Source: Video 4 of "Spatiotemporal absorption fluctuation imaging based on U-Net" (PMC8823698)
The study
The authors film blood flow in live 2.5-day-old chicken embryos and train a neural network (U-Net) to make vessel maps from both the spatial differences in light absorption and its changes over time.

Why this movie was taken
It is the raw video used as the reference when their method is compared with other blood flow imaging methods. There is no dye or fluorescent marker and no treatment is described. The embryo is lit with low-coherence light at 540 nm (10 nm bandwidth); red blood cells absorb it more strongly than the background tissue fluid, so they look darker. One grey-scale panel with black side borders. The stated raw image is 256 × 256 pixels, about 0.83 × 0.83 mm. The camera ran at 500 frames per second with 100 µs exposure; the playback speed and the real time between movie frames are not stated. No clock or scale bar.

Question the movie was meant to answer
Where in the field do red blood cells move, and what does the flow look like in different vessels?

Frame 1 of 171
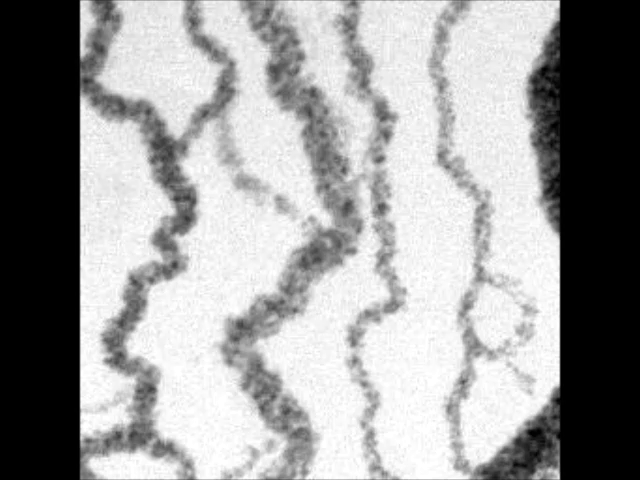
The chick embryo's young circulation is carrying haemoglobin-filled red cells through a branching network, probably the yolk-sac plexus, though the frame doesn't identify the tissue. At 2.5 days the heart is already beating, and chick red cells at this stage are known to be mostly large, nucleated primitive erythrocytes. Haemoglobin absorbs strongly at 540 nm, so the cells supply the contrast. Vessel walls and plasma stay nearly invisible, and a channel appears only where cells occupy it.

The network is already perfused and graded in cell content. The two large vessels at the right margin hold enough overlapping cells to look almost solid. The broad central vessel, roughly 70 µm across, is mottled by many cells, while the narrower winding vessels beside it carry thinner columns. The small loop off the slender vessel nearest the large ones holds only a sparse trail of cells. In the close-up, the fine branch stretching between the left side branch and the central vessel contains separate clumps with clear gaps, probably plasma; its blurred stretch may lie out of focus.

A single frame cannot give direction, speed or pulsatility, or distinguish arteries from veins. The coming frames test where this cell pattern shifts, and whether the sparse branches carry steady, intermittent or stalled flow.

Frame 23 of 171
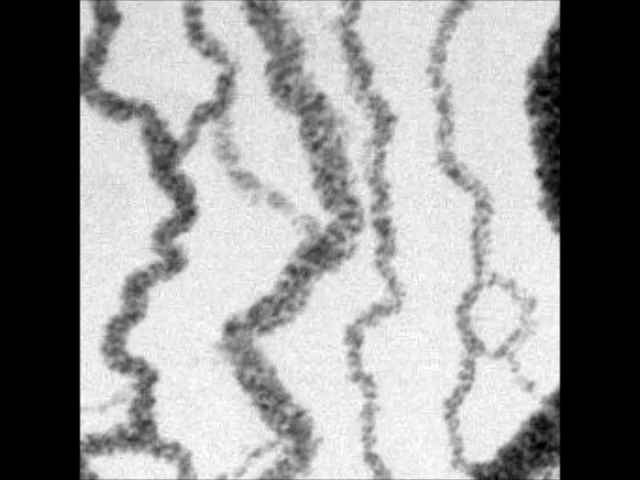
Red cells are streaming through the whole network in one consistent direction, and their speed rises and falls together in every well-filled vessel. In the central vessel the cell pattern moves from the lower limb, round the lower bend and on past the fine-branch junction. Its steps shrink from about 19 µm per frame to 6 µm by frame 8, jump to about 23 µm by frame 13, then ease again. The left, neighbouring and slender vessels slow and surge with it, as a heartbeat's pressure pulse would make them do, and none reverses.

The fine branch beside the central vessel behaves differently. Its clumps keep their order and spacing, yet creep only about 13 µm away from the central vessel, toward the left side branch. This suggests that the pressures at its two ends are nearly equal, leaving little to drive flow; partial obstruction could also slow the cells.

The small loop has two inlets. Cells enter its lower limb from the slender vessel, and during the surge a thin trail enters the spur from the large vessel. Both supplies climb the outer limb and rejoin the slender vessel at the loop's upper end, so the ring is nearly filled by frame 23. The thin branch at the central vessel's lower end is a feeder, passing its cells into the central vessel.

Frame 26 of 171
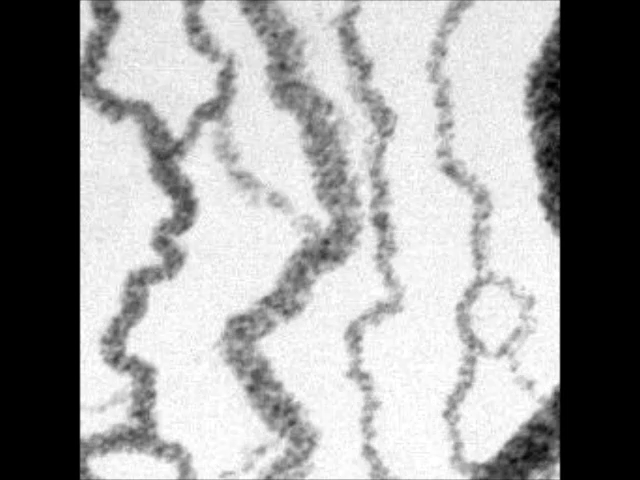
Red cells in the central vessel run from its lower limb, round the lower bend, and up toward the junction with the fine branch, slowing as they go. A pale gap in the cell column, probably plasma-rich, starts at the bend and shifts roughly 40-50 µm toward that junction, while newly arriving cells fill the bend behind it. The steps shorten from about 16 to 13 µm per frame, and the other vessels slow too, so the network is still in the declining phase of its pulse. Because the speed has changed smoothly through the earlier slow phase, where single steps are short, a mistaken match between similar-looking cells is unlikely.

Over the same interval, the clumps in the fine branch barely move, and the few cells on the spur between the large vessel and the small loop advance only about 3 µm toward the loop. Both are probably links with little pressure difference between their ends. The thin feeder at the central vessel's lower end is gappy again, so cells reach the central vessel unevenly by this route, probably because they divide unevenly at a junction farther upstream.

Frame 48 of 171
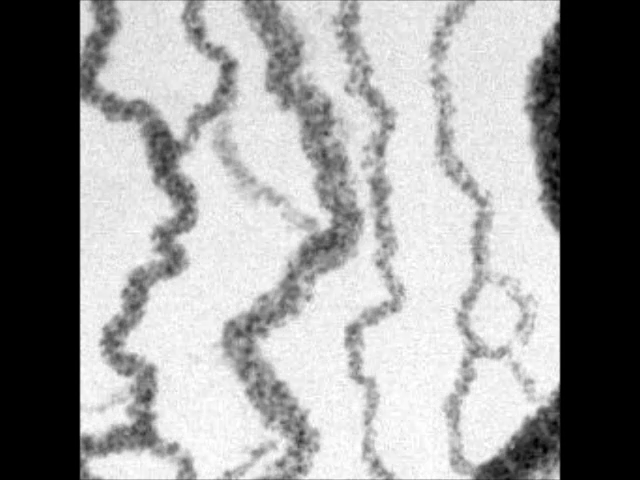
The network completes another slow-and-surge cycle, which now looks like a heartbeat. Cells in the central vessel slow to about 6-7 µm per frame near frames 8, 27 and 48, with a surge to about 26 µm between the last two, so one beat takes about 20 frames. Stage-matched chick embryos are reported to beat at about 60-110 per minute (PMC4019654), or about 2.5 Hz slightly later (PMC3402486). If this heart is similar, each frame step is probably some 20-50 ms.

The fine branch changes in filling but not in pace. Its separate clumps give way to a more continuous pale file that reaches the junction, while its cells still creep only about 15 µm away from the central vessel. The change is therefore in cell spacing.

At the surge, a thin file enters the spur from the large vessel and then moves on toward the small loop, whose lower limb fills with cells from the slender vessel. A few cells also leave the central vessel across the narrow gap above the fine-branch junction and end up along the facing side of the next vessel. This is a short bridge between the two. The broad vessels keep exchanging cells within unchanged outlines.

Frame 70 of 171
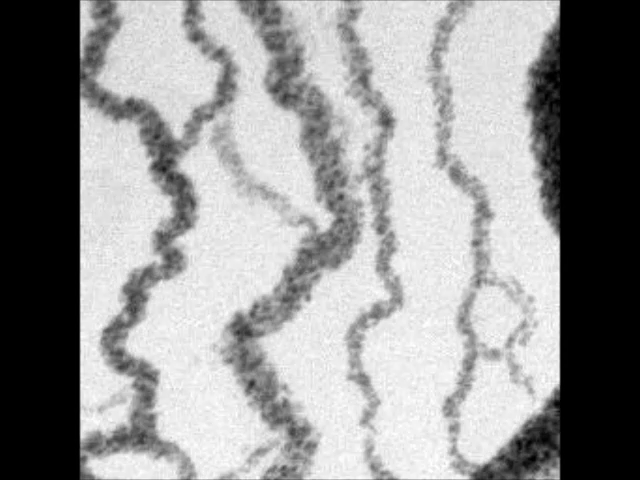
Red cells cross from the central vessel into its neighbour, filling the short bridge between them more fully than in any earlier interval. A strand leaves the central vessel just beyond the fine-branch junction around frame 62, spans the gap by frames 64-66 and then thins as its cells join the neighbour. The bridge thus draws off part of the central stream, in an uneven supply that probably depends on which cells happen to pass its mouth.

The fine branch now holds a sustained file that joins the central vessel in a hooked tip. The junction is therefore open, and lasting obstruction there is unlikely. Its cells still creep away from the central vessel, by only about 12 µm over a whole heartbeat in which the central stream travels about 360 µm. Low driving pressure explains this contrast best.

In the small loop, cells from the spur join the outer limb and climb toward the slender vessel, while the lower limb is gappy, so the balance between the loop's two inlets keeps changing. The broad vessels slow again near frame 67 within stable outlines.

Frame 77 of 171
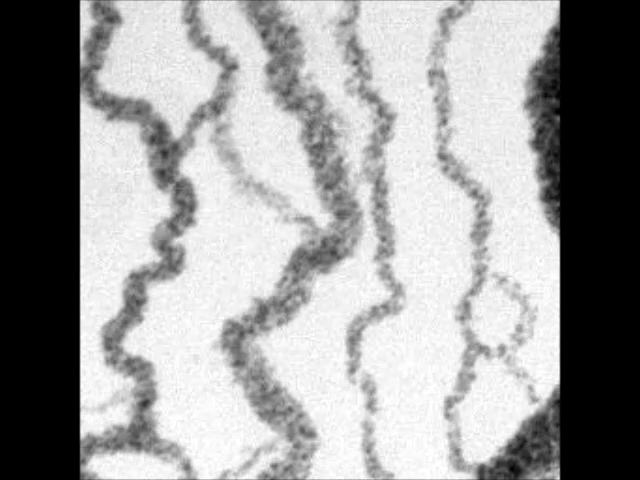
A new heartbeat surge drives cells through the network, and the spur takes in a fresh trail from the large vessel. Central-vessel cells accelerate to about 22-23 µm per frame, and the spur's steps rise with them. For a few views the spur is continuous from the large vessel to the outer limb of the small loop, while a beaded chain nearly closes the ring. The loop is therefore fed through both the spur and its lower limb, and empties upward into the slender vessel.

In the central vessel, the column thins between the lower bend and the fine-branch junction late in the interval. Because the wall is invisible, this is more likely a passing plasma-rich stretch than vessel narrowing, and it travels in a stream that consistently runs up toward the junction.

The fine branch's file persists, and its cells creep only about 6 µm away from the central vessel despite the surge, so little of the pressure pulse drives flow along it. Short gaps also open in the two winding neighbours, consistent with uneven cell spacing.

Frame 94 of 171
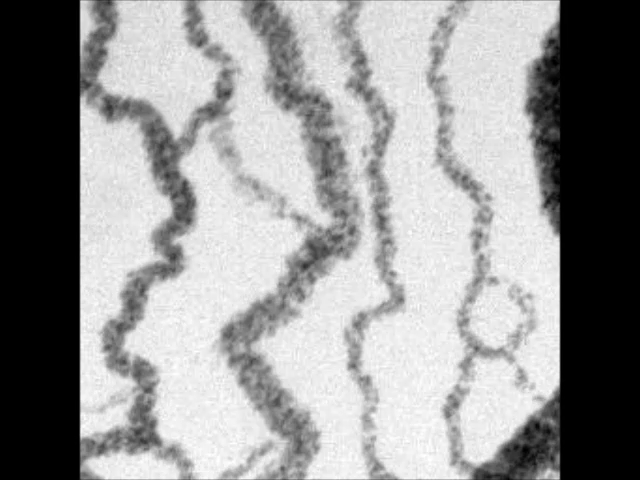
The network passes through another slow phase and into the next surge, and each weakly driven link responds in its own way. Central-vessel cells slow to about 6 µm per frame near frame 87 and regain about 23 µm by frame 94. As the surge arrives, new cells enter the spur from the large vessel behind the clump already partway along it, so this clump is on its way to the loop.

The fine branch's file reaches the central vessel throughout but breaks into small clumps near the junction by the end. Its cells keep the same creep away from the central vessel, about 10 µm in all, so the clumping reflects how many cells enter and how they are spaced.

The bridge briefly carries a string of cells from the central vessel across most of the gap to its neighbour, then thins to a few. In the small loop, the lower limb gains a continuous file from the slender vessel while the upper limb, the loop's outlet, becomes gappy. The broad vessels keep exchanging cells without visible calibre change.

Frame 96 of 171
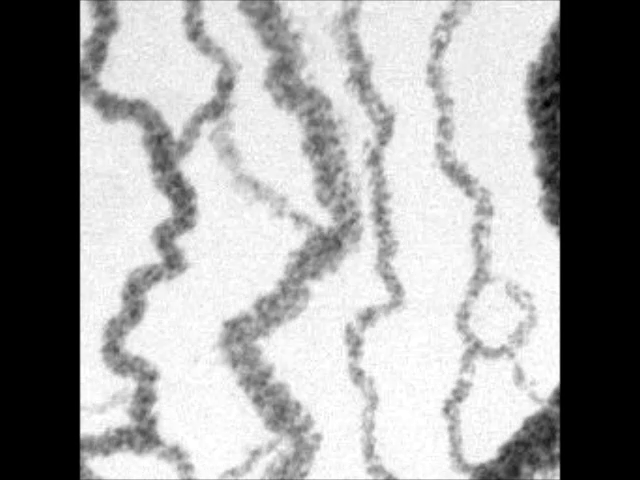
Red cells in the central vessel run fast up from the lower bend, past the fine-branch junction and on into the upper limb, near the peak of the heartbeat's surge. The pattern shifts about 22 µm per frame, so a dense patch just below the junction moves into it and a loosely packed group beyond the junction moves farther up.

The fine branch's clumps move only about 1 µm. The contrast within one field is therefore more than twentyfold, even though the branch opens directly onto the central vessel and holds cells up to it. Low pressure difference between its ends probably explains this.

The surge also pushes a thin trail of cells into the spur from the large vessel, confirming that this route is an open inlet to the small loop. At the loop's upper end, cells leave into the slender vessel and the stretch behind them is briefly empty. In the bridge, the few cells that remain are close to the neighbouring vessel.

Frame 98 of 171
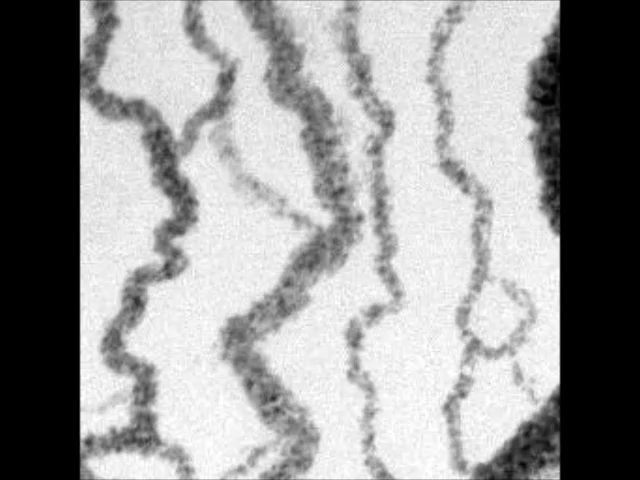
Red cells keep streaming quickly through the central vessel, at about 21 µm per frame, while the weakly driven links move far less. At its lower bend, pale plasma streaks open among the cells, then a dense group from the lower limb fills the bend and moves on toward the fine-branch junction. At this speed each view holds a partly reshuffled pattern, as expected where cells in mid-stream overtake those near the wall.

The fine branch holds its file in nearly the same position, somewhat paler in its middle stretch, consistent with continued slow flow. On the spur, the main clump advances about 5 µm toward the small loop. The tail of the trail behind it has left the large vessel's edge, because the cells that had just entered have moved inward and few follow them. At the loop's upper end, a few cells arrive from the outer limb toward the outlet into the slender vessel.

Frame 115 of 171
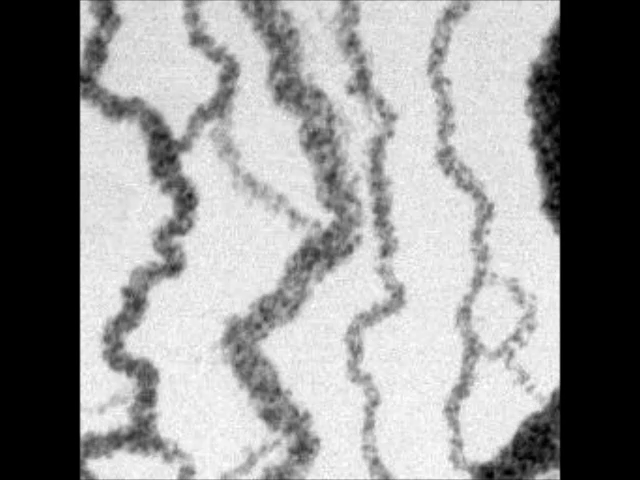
The small loop is refilled by its two inlets in turn as the heartbeat slows and surges again. At first the lower limb holds an almost continuous file from the slender vessel, and the spur only a detached clump. By the end, those lower-limb cells have moved round into the outer limb, and the spur's clump has reached the loop and joined them. The zigzag chain from the outer limb down the spur is therefore a supply line from the large vessel, and a fresh trail enters behind it with the new surge. The loop's cells travel about 47 µm over the interval, against about 284 µm for those in the central vessel.

Between the central vessel and its neighbour, thin oblique trails of cells cross toward the neighbour and then become sparse.

The fine branch starts with a smooth tip at the central vessel, then becomes beaded and finally stops just short of it. Its cells have crept only about 7 µm away from the central vessel, so few new ones are entering behind them. The broad vessels slow near frame 107 and then speed up within stable outlines.

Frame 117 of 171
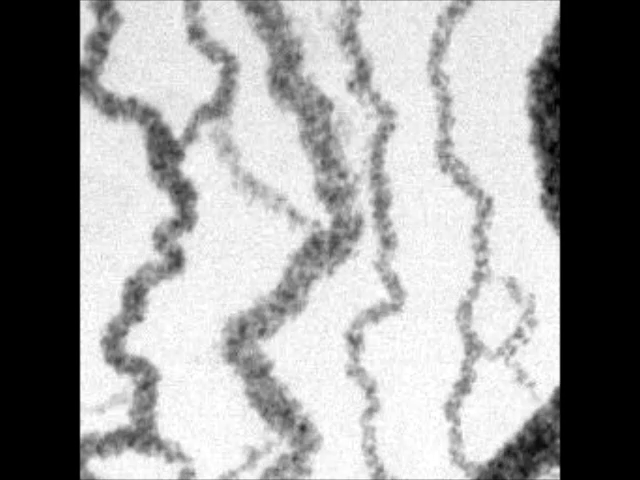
Red cells keep streaming through the central vessel near the top of the surge, about 21 µm per frame, while the weakly driven links advance much less, so neighbouring channels are working at very different speeds. Cells from the vessel's lower limb fill its lower bend, and the crowded region then merges with the column leading toward the fine-branch junction.

The fine branch's clumps hold their order and position almost exactly. By contrast, the thin feeder at the central vessel's lower end changes from nearly continuous files to scattered clumps as its cells advance about 10 µm into the central vessel, showing that not all small branches are slow.

In the small loop, the outer-limb cells advance about 6 µm toward the slender vessel, and the last few cells at the upper outlet leave. On the spur, a faint trail still stretches in from the large vessel, so supply from that side continues. A faint group beside the central vessel probably lies in the bridge.

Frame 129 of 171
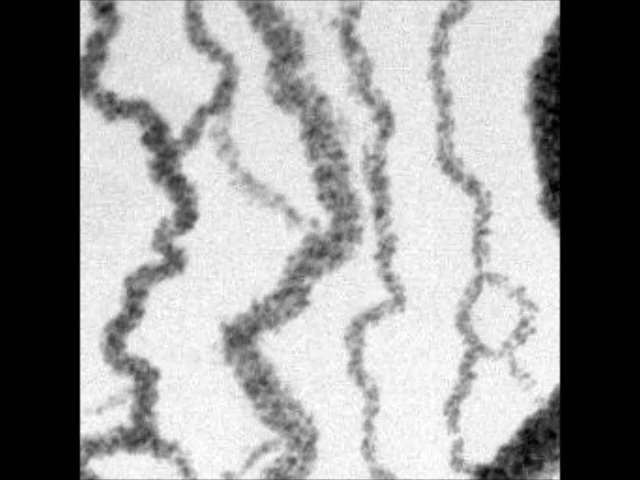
Red cells from the small loop reach its upper outlet and begin to rejoin the slender vessel as the heartbeat slows. A few cells climb from the outer limb toward the outlet, and by the end a thin chain links the outer limb to the slender vessel. The loop's cells advance about 23 µm in all, and the spur's short trail moves about 18 µm toward the loop, so this route is open but weakly driven.

In the central vessel, steps shrink from about 21 to 6 µm per frame near frame 126, the slow phase of the beat. A crowded patch in the lower limb approaches the lower bend and fills it, in line with flow up toward the fine-branch junction.

Between the central vessel and its neighbour, sparse cells form an oblique strand in mid-interval and later lie mostly against the neighbour, having moved that way across the bridge. The fine branch's clumps near the junction scarcely move, while the thin feeder at the central vessel's lower end becomes a continuous file again, consistent with uneven cell supply from upstream.

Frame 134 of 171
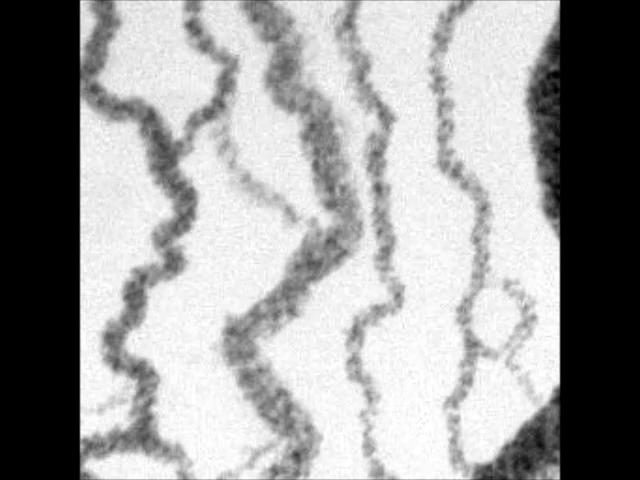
The next heartbeat surge pushes cells through the small loop into the slender vessel and draws new ones into the spur from the large vessel. The chain at the loop's upper outlet drains into the slender vessel step by step, leaving that stretch empty while cells behind it climb the outer limb. Over the same views, a trail enters from the large vessel and joins the spur's earlier cells, which move about 22 µm toward the loop. Net flow here therefore runs from the large vessel through spur and outer limb to the slender vessel, with the lower limb adding cells from the slender vessel's lower stretch. A fresh trail has followed each earlier surge clearly enough to link spur filling to the beat.

In the central vessel, steps lengthen from about 13 to 22-23 µm per frame, and the crowded group at the lower bend spreads up the limb toward the fine-branch junction, leaving a more even, narrower cell column. The fine branch's clumps stay almost fixed, and its contact with the vessel fades. The thin feeder at the central vessel's lower end becomes sparser and beaded, probably from uneven cell supply.

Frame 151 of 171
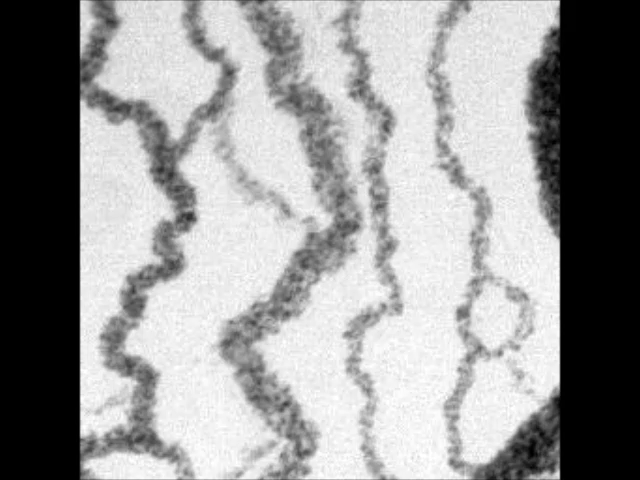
Red cells cross from the central vessel into its neighbour in a short burst. A few cells first lie beside the central vessel near the fine-branch junction. An oblique strand then appears toward the neighbour and, by about frames 142-144, spans the whole gap. Next, its cells sit mainly against the neighbour and finally thin out. The strand's pattern moves step by step toward the neighbour, so flow is out of the central vessel, probably down a small pressure difference.

In the small loop, the upper limb refills early as cells climb from the outer limb, and it keeps a thin chain to the slender vessel, so the ring is nearly closed again. The spur's trail has left the large vessel and shrunk to a short clump moving toward the loop. Delivery from the large vessel is therefore sparse and intermittent.

In the fine branch the clumps shift by about 10 µm, with no pause or jump to match the burst next door. The central vessel's flow slows to about 6 µm per frame near frame 146 and then surges again, always in the same direction.

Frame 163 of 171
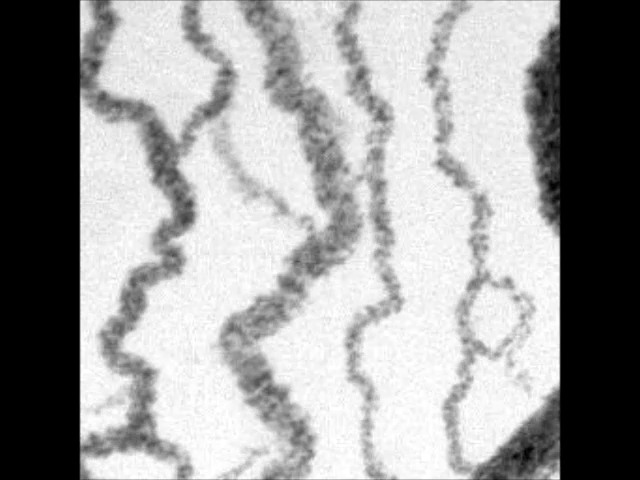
Red cells again cross from the central vessel into its neighbour. For most of the interval the gap between the two vessels holds few cells. A short oblique strand then reaches across from the central vessel around frames 161-163, and its cells collect against the neighbour. This burst follows the last by about one heartbeat, but earlier ones were irregularly spaced, so cell entry at the bridge's mouth probably matters more than the pulse itself.

In the small loop, the chain at the upper outlet thins and breaks, then re-forms as cells climb from the outer limb to the slender vessel. The spur's cells move about 30 µm toward the loop, and the leading ones join the outer limb. A short trail enters from the large vessel early on, during the surge, and then little follows, leaving a clump partway along.

The fine branch's clumps creep only about 8 µm, so the burst next door leaves them unaffected. The central vessel slows from the peak of its surge while keeping its direction from the lower limb to the fine-branch junction.

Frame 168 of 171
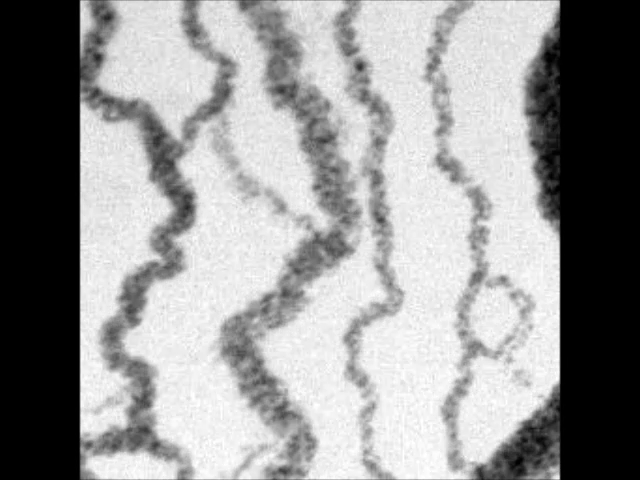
Red cells in the central vessel run from its lower limb, round the lower bend and up toward the fine-branch junction, through the slowest part of a heartbeat. Their steps shrink from about 13 µm per frame to 6 µm near frame 166, then start to lengthen again. The short steps make single groups easy to follow. A dense block just below the bend advances and fills it, while the pale, probably plasma-rich gap that lay there moves on into the upper limb. Over the interval the stream moves about 46 µm in all. The gap lingers just beyond the bend because the whole network is slow at this moment.

The bridge to the neighbouring vessel empties after its burst, leaving only a few cells against the neighbour, as expected for intermittent supply. The fine branch breaks into clearer clumps that scarcely move. The small loop keeps most of its cells, and the spur's clump creeps about 8 µm toward the loop with no cells behind it, so little blood is entering from the large vessel. The thin feeder at the central vessel's lower end regains a smoother file.

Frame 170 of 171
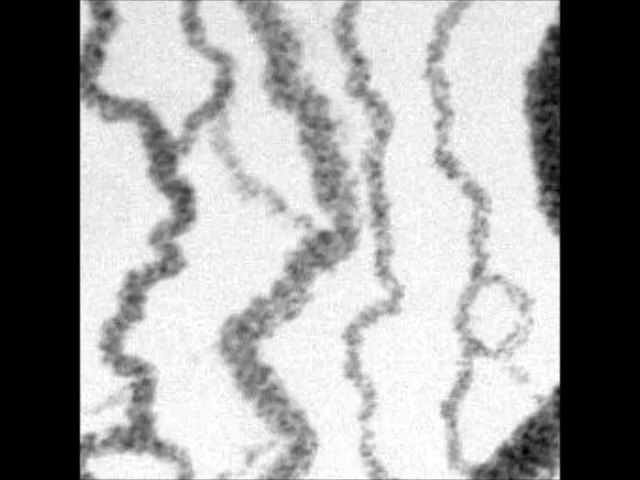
A new heartbeat surge is starting: red cells in the central vessel speed up from about 8 to 21 µm per frame, and the plasma-rich gap beyond the lower bend fills as crowded cells spread from the bend into the upper limb. The easing in the last note was therefore the slow phase of one beat. The column thins just beyond the fine-branch junction, probably from uneven cell spacing.

The small loop is almost a complete ring again, its cells advancing about 9 µm toward the slender vessel. On the spur, the clump moves a similar distance toward the loop, and a few new cells enter at the large vessel's edge, as they have at earlier surges. The fine branch's clumps hold position, and the bridge to the neighbouring vessel stays sparse. The thin feeder at the central vessel's lower end breaks from a smooth file into a short clump. This again fits uneven cell supply, without visible calibre change.

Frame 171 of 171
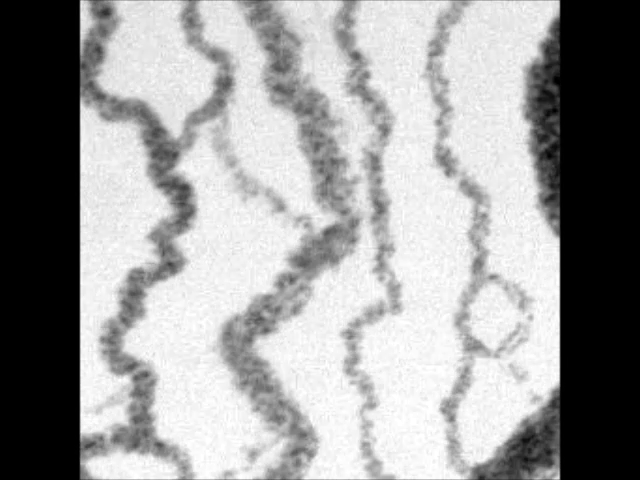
Red cells in the central vessel are carried up from the lower bend toward the fine-branch junction by the rising surge, about 23 µm in this single step. A compact dark group leaves the bend, clumps ahead of it close up into a dense block below the junction, and cells fill part of the thin stretch beyond it. The direction has been the same in every beat.

The fine branch's clumps move by only about 1 µm, so its slow creep away from the central vessel lasts to the end of the movie. In the small loop, cells still line most of the ring. The spur's clump and the new cells near the large vessel's edge move about 5 µm toward the loop, continuing the delivery that began with this surge. The bridge to the neighbouring vessel stays sparse.

The network thus ends as it began, with pulsing one-way conduits joined by slow or unevenly filled links. These are probably set by small pressure differences and uneven cell entry, without visible calibre change.

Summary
The chick embryo's heartbeat drives red cells one way through a branching network, probably yolk-sac plexus, whose channels show only where haemoglobin absorbs light. Across frames 1-171 flow slows and surges about every 20 frames (slowest near 8, 27, 47, 67, 87, 107, 126, 146 and 166) without reversing, and outlines stay stable. In the central vessel, cells run from the lower limb round the lower bend past the fine-branch junction, at about 6 to 25 µm per frame. The left, neighbouring, slender and large marginal vessels flow the same way across the field.

The smaller links differ. The fine branch creeps away from the central vessel at about 0.6 µm per frame throughout, whether clumped (frame 23), smoother (frame 70) or clumped again (from about frame 94). The small loop is fed by the slender vessel and, through the spur, by the large vessel, and empties upward into the slender vessel (frames 115, 134, 170). A bridge passes cells from the central vessel to its neighbour, most clearly near frames 65, 143 and 162. Small pressure differences and uneven cell entry probably explain this, without visible remodelling.

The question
The movie answers this well. Red cells move in every well-filled vessel, including the dense marginal ones. Average speeds, in µm per frame, are about 17 in the central vessel, 7 in the left and neighbouring vessels, 5 in the slender vessel and bridge, 2-3 in the loop and spur, and 0.6 in the fine branch. The left vessel divides, its side branch carrying cells away; a thin feeder joins the central vessel at its lower end.

Absolute speed is not given, because the time between frames is not stated. If a beat lasts 0.4-1 s, as reported near this stage (about 60-110 per minute, PMC4019654; about 2.5 Hz slightly later, PMC3402486), central flow averages roughly 0.3-0.9 mm/s, within the 1 µm/s to 1 mm/s measured in chick yolk sac (PMC4019654). Artery-vein identity remains unresolved, since all vessels pulse and the field holds both diverging and joining branches.

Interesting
First, the fine branch runs about 30 times slower than the central vessel it opens from, though its speed still pulses faintly. Its change between clumps and a smooth file comes without a lasting change in speed, so cell spacing or focus is the likely cause. I am confident of the slow flow, less so of why. A plasma tracer would show whether plasma moves faster than the cells.

Second, the spur takes in cells from the large vessel with each surge, so the loop has two inlets and one outlet. I am confident of the direction. In zebrafish brain, pruned segments often form loops and carry low, variable flow beforehand (PMC3419171), so the spur could be a regression candidate; that is a guess. Imaging over hours with an endothelial label would test it.

Third, the bridge flows out of the central vessel in irregular bursts of cells that are not clearly tied to the beat. Uneven cell entry at its mouth is the likeliest cause. Tracking cells at its mouth in all 500-per-second frames would test this.

